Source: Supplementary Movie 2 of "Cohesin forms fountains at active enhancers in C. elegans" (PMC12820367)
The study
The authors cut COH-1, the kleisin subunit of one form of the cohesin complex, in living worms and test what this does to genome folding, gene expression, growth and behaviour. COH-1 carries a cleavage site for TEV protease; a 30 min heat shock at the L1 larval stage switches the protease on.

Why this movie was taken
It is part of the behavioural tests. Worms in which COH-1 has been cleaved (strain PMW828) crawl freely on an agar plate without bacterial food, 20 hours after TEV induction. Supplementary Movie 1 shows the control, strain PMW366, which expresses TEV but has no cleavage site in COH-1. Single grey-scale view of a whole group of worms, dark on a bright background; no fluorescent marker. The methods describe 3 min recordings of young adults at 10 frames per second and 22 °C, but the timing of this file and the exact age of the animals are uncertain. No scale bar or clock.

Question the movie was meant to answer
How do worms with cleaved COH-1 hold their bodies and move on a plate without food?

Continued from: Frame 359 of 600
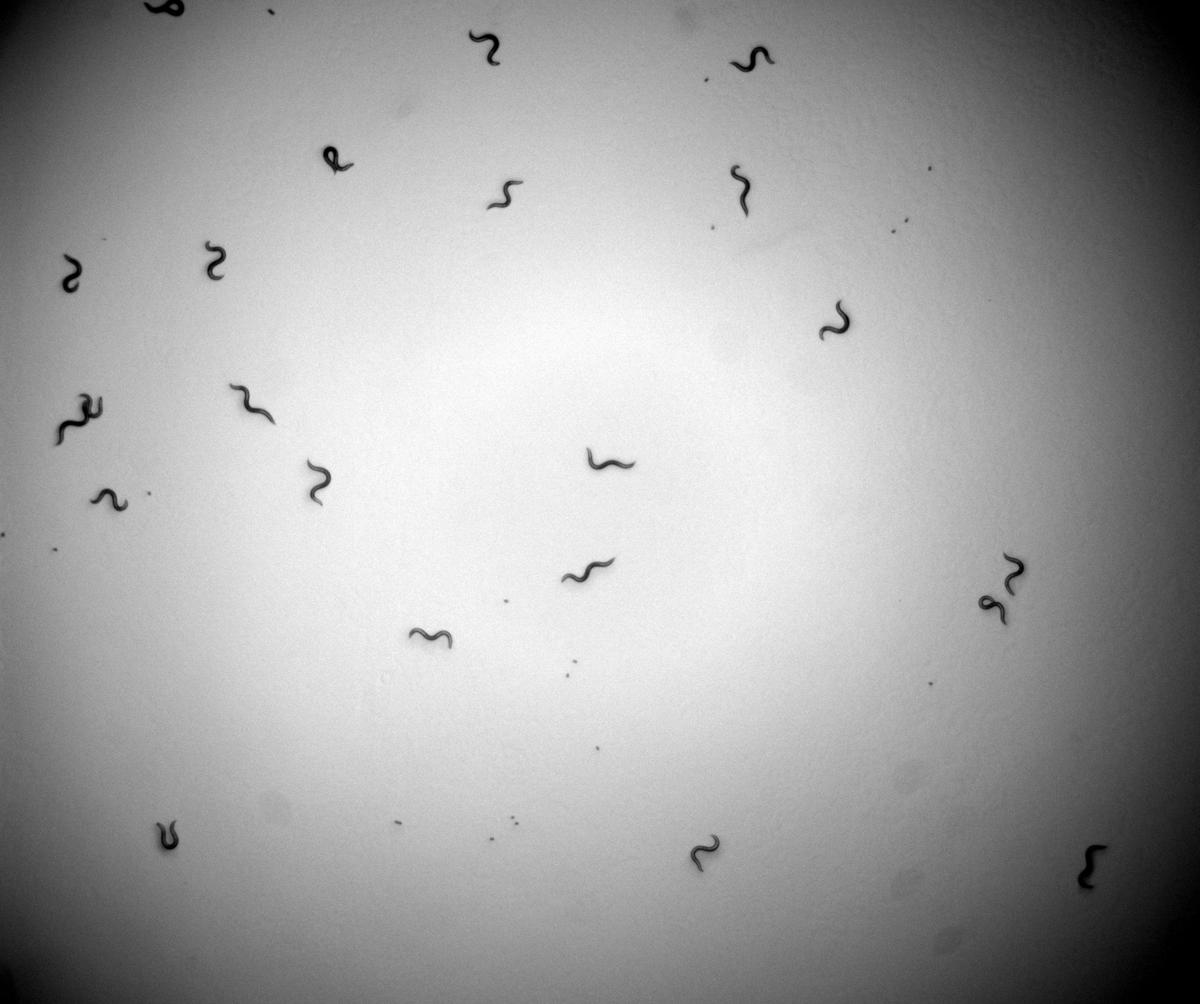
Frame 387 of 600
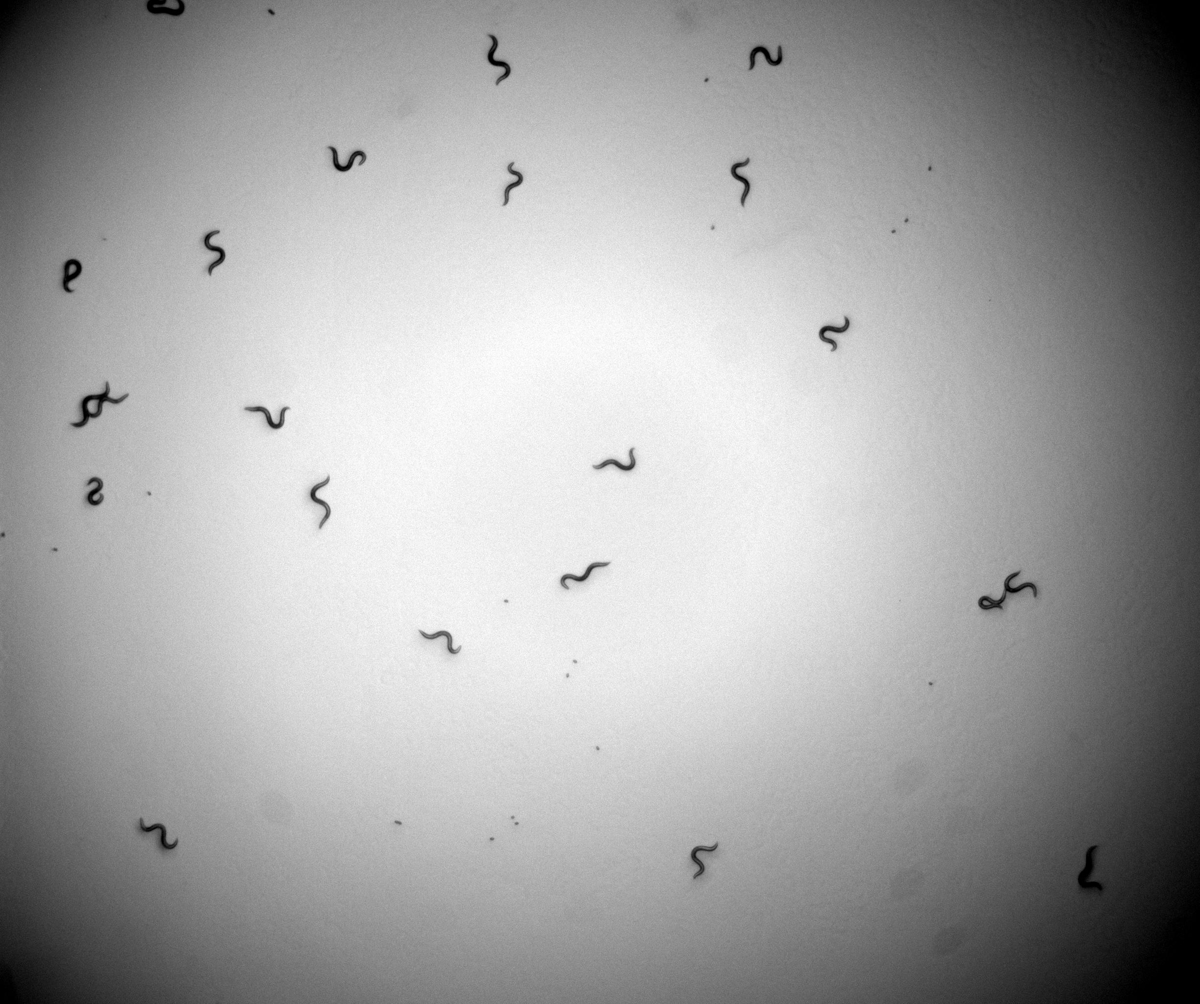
The worms' motor circuits overbend even in an animal that had looked nearly normal in depth, so shallow bending is not a stable trait. The shallow upper-left worm, which barely moved for most of the movie, deepens both hooks of its S; the upper one closes against the body and holds, while the lower one shrinks. By contrast, the neighbouring worm that had held a ring keeps loosening and ends as an open S, so a long coil need not be followed at once by another.

The other upper left-hand worm, looped at the start, clears its loop fairly quickly into an open wave, so its re-formed coil was again reversible. The lower right-edge worm keeps its loop. Its neighbour reaches it only afterwards, so contact did not start that coil.

The left-edge worm and its neighbour now cross, and the ring between them seems enclosed by two bodies, so it should not count as coiling. Just below, an uncontacted worm folds from an open wave into a compact S as it shifts a little, while other left-hand worms advance with open bends. Excess depth with delayed release, probably from altered feedback or local inhibition, still fits the loopers.

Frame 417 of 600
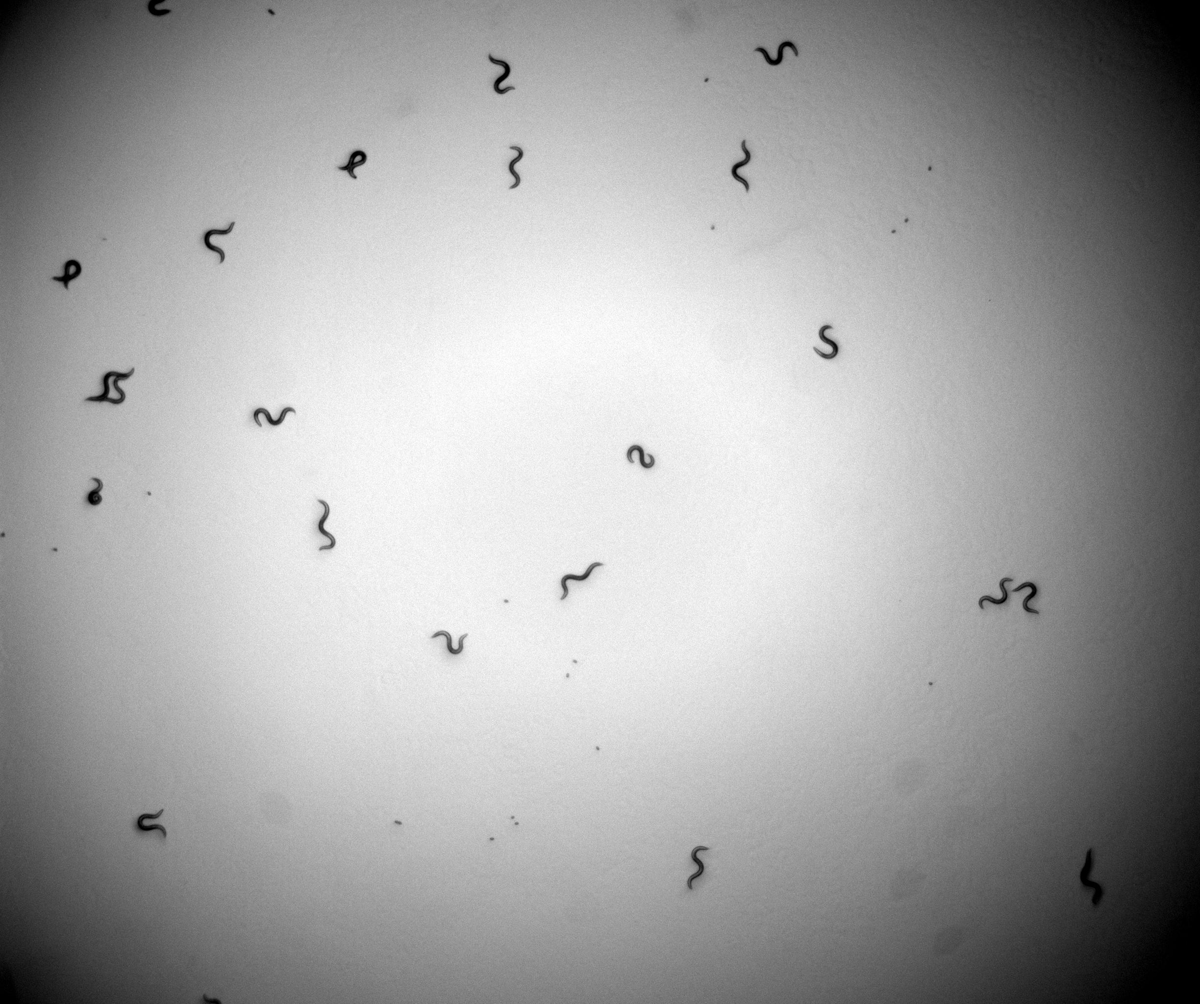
The worms' motor circuits repeat the hook-to-crossed-loop sequence in two animals, so it looks like a common form of overbending here. An upper left-hand worm that looped before starts as an open S, closes its leading hook against its body, then pushes the tip past the crossing until both ends project from a mid-body loop. The formerly shallow worm nearest it at the edge, already closed, goes through the same last step. This probably reflects an oversized bend shifting along the body before it is released, though a deep omega turn would begin similarly.

The compact S below the touching pair instead winds its lower end into a tight knot without contact or travel. A worm above the one that coiled near the centre earlier deepens an open wave into a tight S. The lower right-edge loop opens while still close to its neighbour, so crowding did not hold it shut.

The touching pair shift from crossed to nearly parallel, still uninformative about coiling. A nearby left-hand worm advances over half its end-to-end length with open bends, so effective propagation persists.

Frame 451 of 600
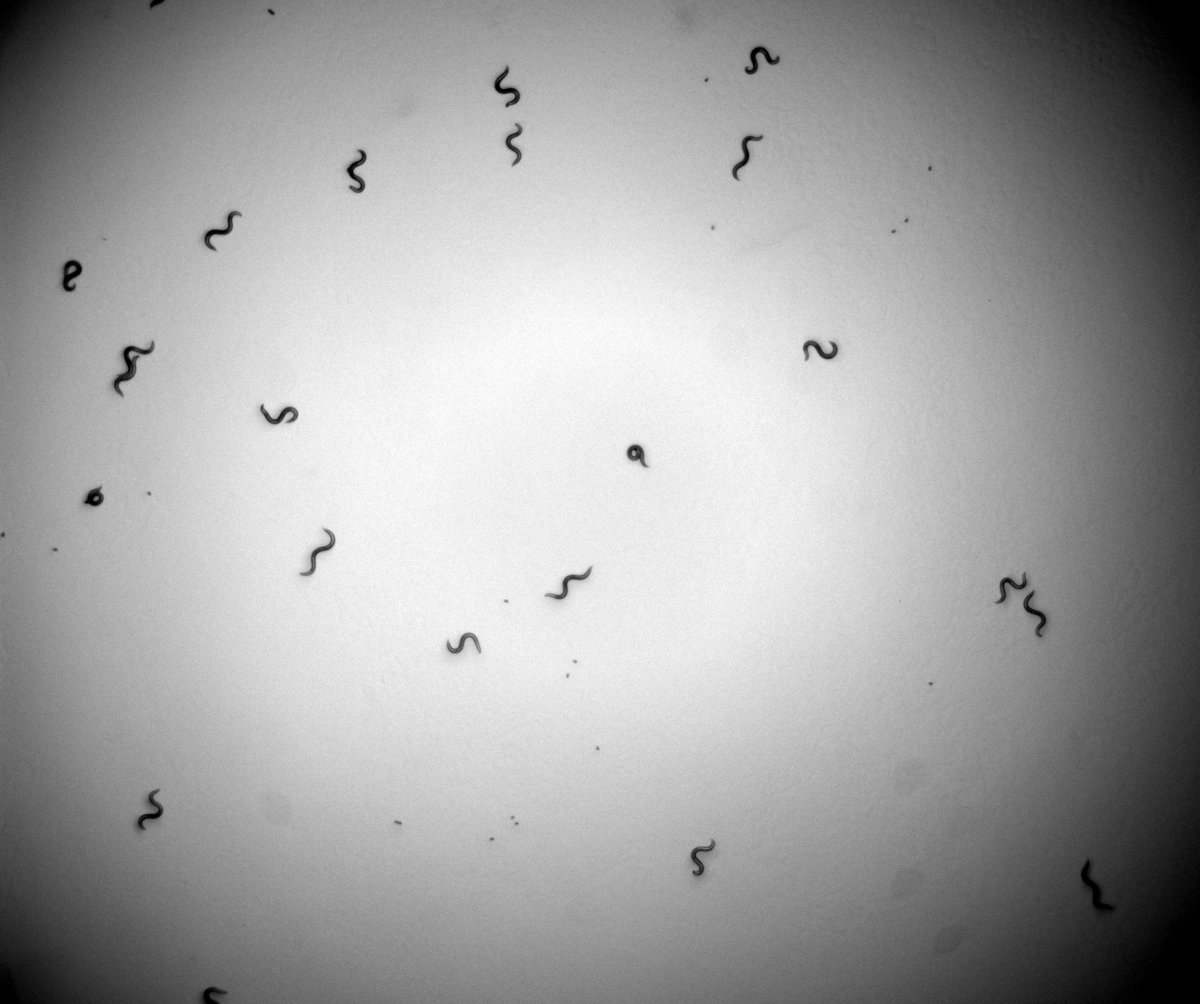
The worms' motor circuits finish the same oversized bend differently in different animals, so release varies more than loop formation. The upper left-hand worm that had just crossed itself draws one end back through, opens its loop about halfway through the interval and ends in an S. Its edge neighbour, closed in the same way, holds its loop throughout, then curls the projecting end the opposite way into a figure eight. A new opposing bend therefore formed without clearing the old one, as expected if stretch feedback or local inhibition is too weak to end a bend, though posture cannot tell these apart.

The upper central worm tightens its S into a ring by mid-interval and keeps it. The small knot gradually draws in its free end, leaving only short tips projecting. Neither touches another worm.

Limits on bending are not lost everywhere: the worm right of centre deepens a hook, then relaxes into an S, and a lower left-hand worm advances about half its length with open bends.

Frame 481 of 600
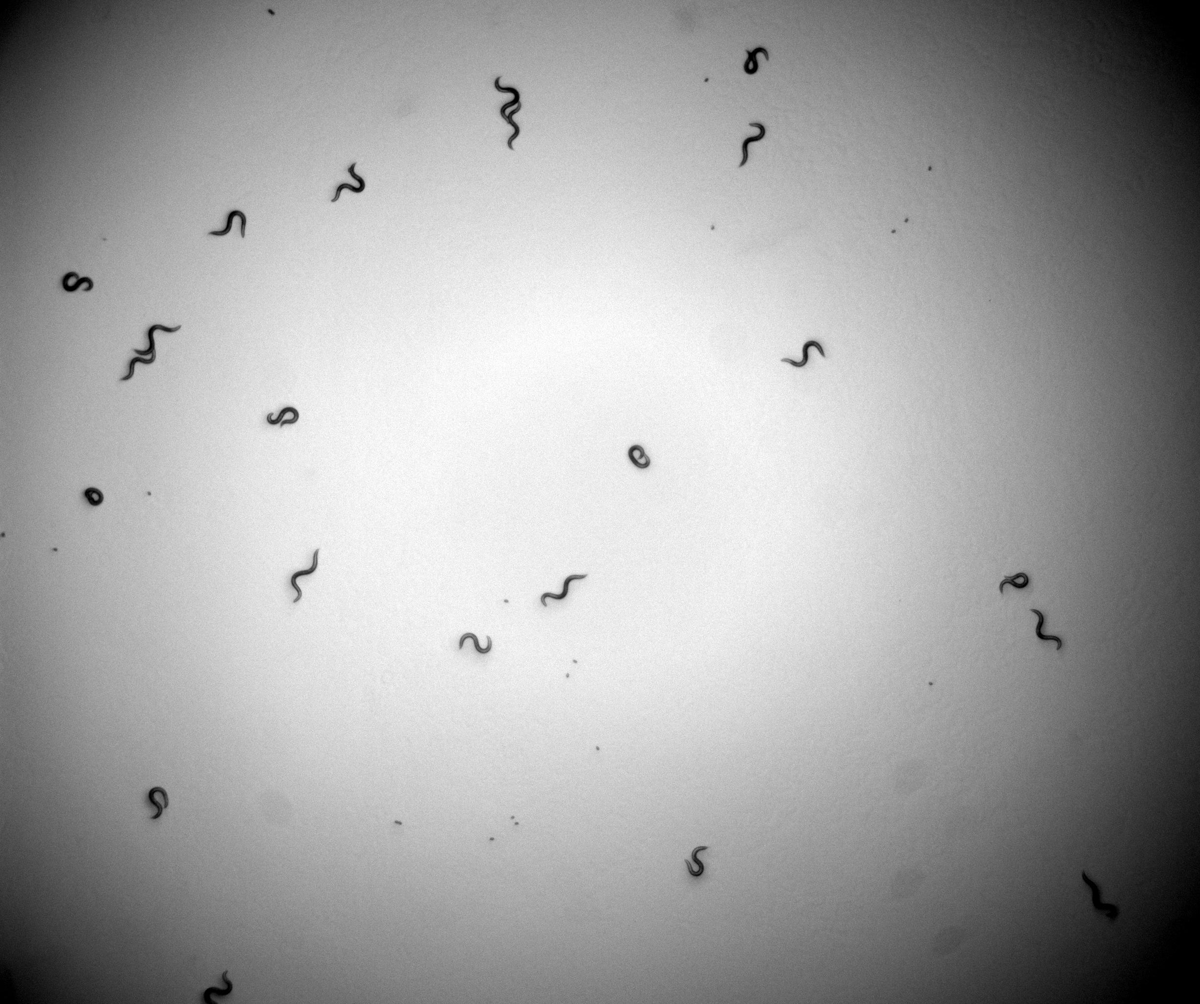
The worms' motor circuits show that releasing one bend does not stop the next from overshooting. The edge worm held in a figure eight finally opens into an S by mid-interval, but late on it closes one end again beside a hook of opposite sign. Its muscles can clear a loop, so poorly limited bend depth, perhaps from altered stretch feedback, fits better than fixed contracture.

Overbending also builds without contact: the worm near the top closes a new loop, a worm at lower left curls its leading end shut, and a left-hand worm tightens both hooks of its S almost shut. The upper right-edge worm closes its loop as its neighbour moves away. The small knot draws in its tips and stays ringed, while the upper central worm's loop widens but takes in its free end, a rearrangement more than a release.

Another lower left-hand worm still advances with shallow bends. Two worms near the top come into contact yet keep open waves, so touch alone does not trigger coiling.

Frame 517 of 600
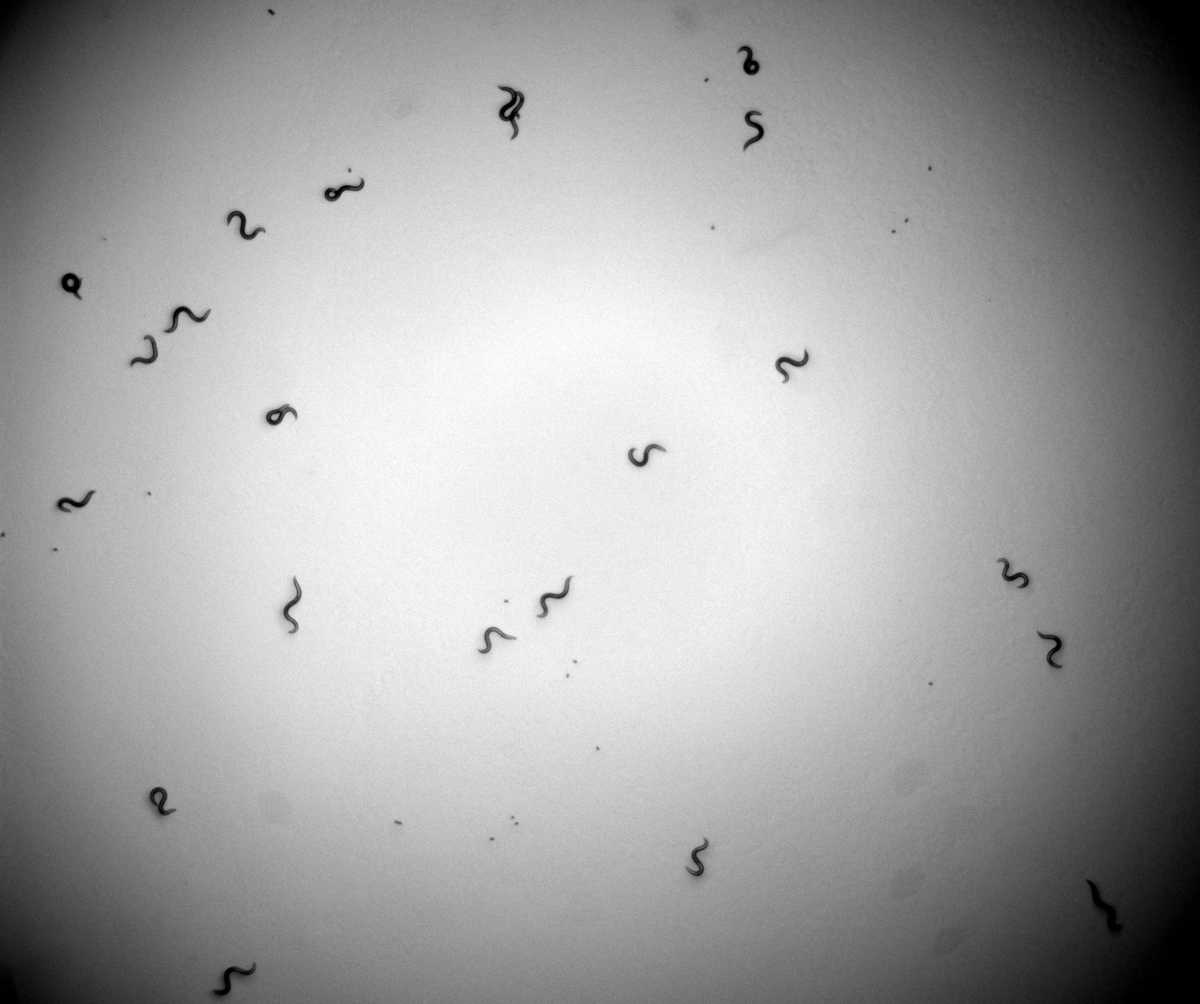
The worms' motor circuits can hold a coil for a long time and then clear it quickly, so the coil looks more like a delayed switch to the next bend than stiff or contracted muscle. The small left-hand knot stays closed at first, by now for about 100 frames, well over one wave cycle for these worms; then one end pushes out, the remaining loop flattens behind it, and the worm moves off that way in a shallow wave before deepening again. If that end is the head, a new run carried the old bend out toward the tail. The upper central worm opens its ring more gradually into an S, and the upper right-edge loop also unfolds.

Elsewhere overbending restarts. The worm with two hooks opens one while closing the other, and a neighbour above it closes a small loop at one end. The edge worm straightens its hook but keeps its loop, so opposite bends are released independently, perhaps through uneven local inhibition or stretch feedback.

The left-hand touching pair separates, while the pair near the top overlaps more. A lower left-hand worm still advances about half its length.

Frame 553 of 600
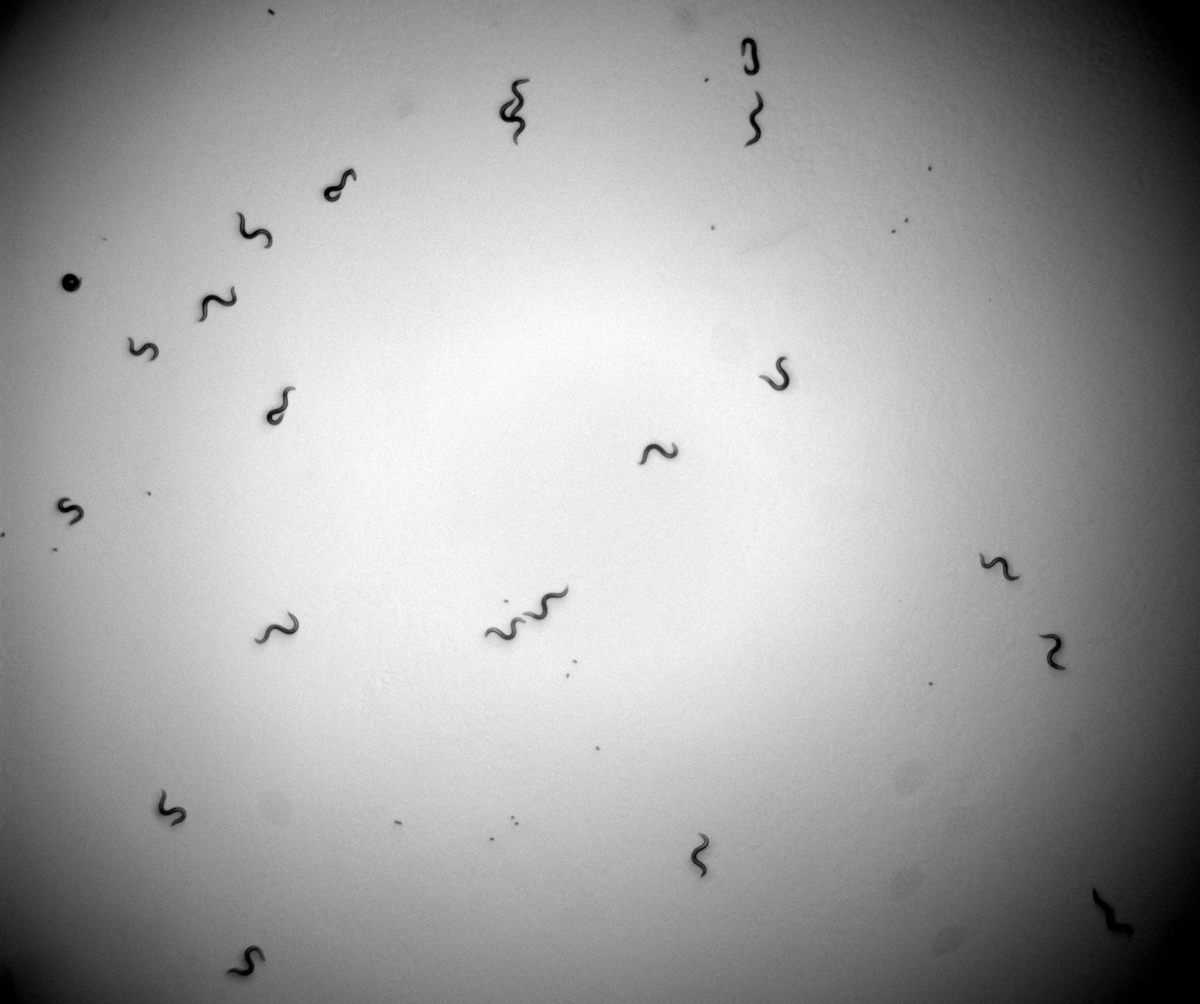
The worms' motor circuits produce two kinds of overbend here: brief ones that clear within the interval and one that winds up completely. A left-hand worm deepens its hook into a closed loop and soon unfolds into an S; the worm below it at the edge crosses itself and opens in the same way. If these were the only loops, deep turns would explain them well, so omega turns may account for some of the brief closures. The upper edge worm instead draws in its projecting end and finishes as a compact coil, without contact, so a straightened end does not predict release.

In two other left-hand worms, the mid-body loop shifts to one end as that end draws in, again suggesting a large bend passing along the body. The worm near the top opens into a C, with both ends curved to the same side.

A lower left-hand worm reorients without touching itself, and another advances over half its length, so some animals still limit bend depth.

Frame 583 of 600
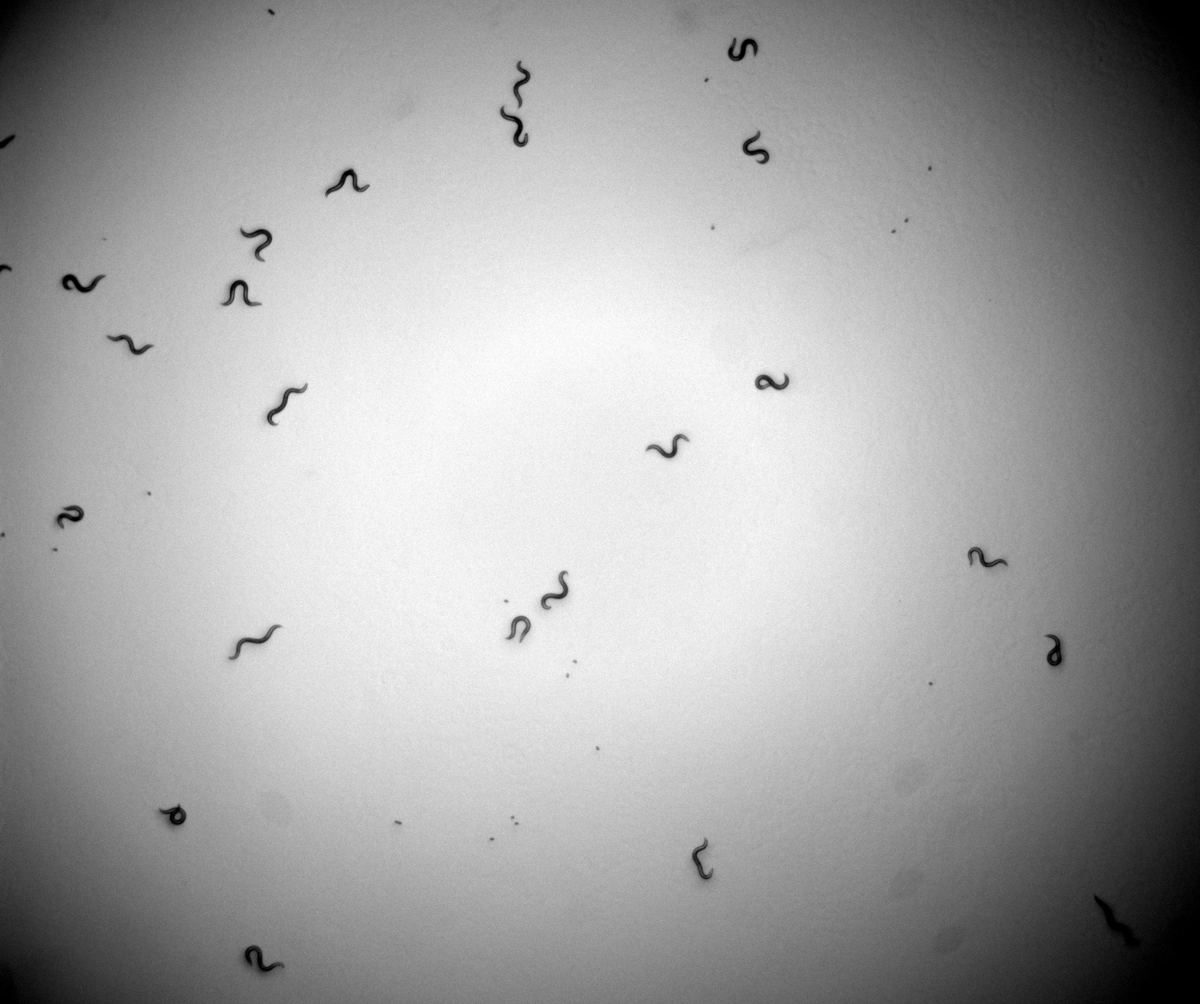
The worms' motor circuits clear even the tightest coil seen here, so complete winding is still not fixed contracture. The compact edge worm stays closed for about half the interval; then one end pushes out, the ring shrinks behind it, and the worm finishes as a hooked S. This repeats the long-hold, quick-exit pattern of the earlier knot and fits a delayed switch to the next bend. Two other left-hand loops open smoothly, one into a shallow S and one into a W.

Overbending starts again in different animals, all without contact: the worm right of centre, the lower right-edge worm and a lower left-hand worm each tighten a hook into a loop. The worm right of centre has not reversed its travel in this movie, yet its leading end hooks shut, unlike an omega turn after a reversal. The left-edge worm closes a loop and reopens it within the interval, so an omega turn could explain that one. The overlapping pair near the top slides apart without either animal locking.

A lower left-hand worm flattens its wave and advances about half its length. Bend generation persists after COH-1 cleavage, with depth and release variable. Worms in the control movie bend less deeply and rarely loop, so the excess goes with the cleavable COH-1 and not with TEV alone.

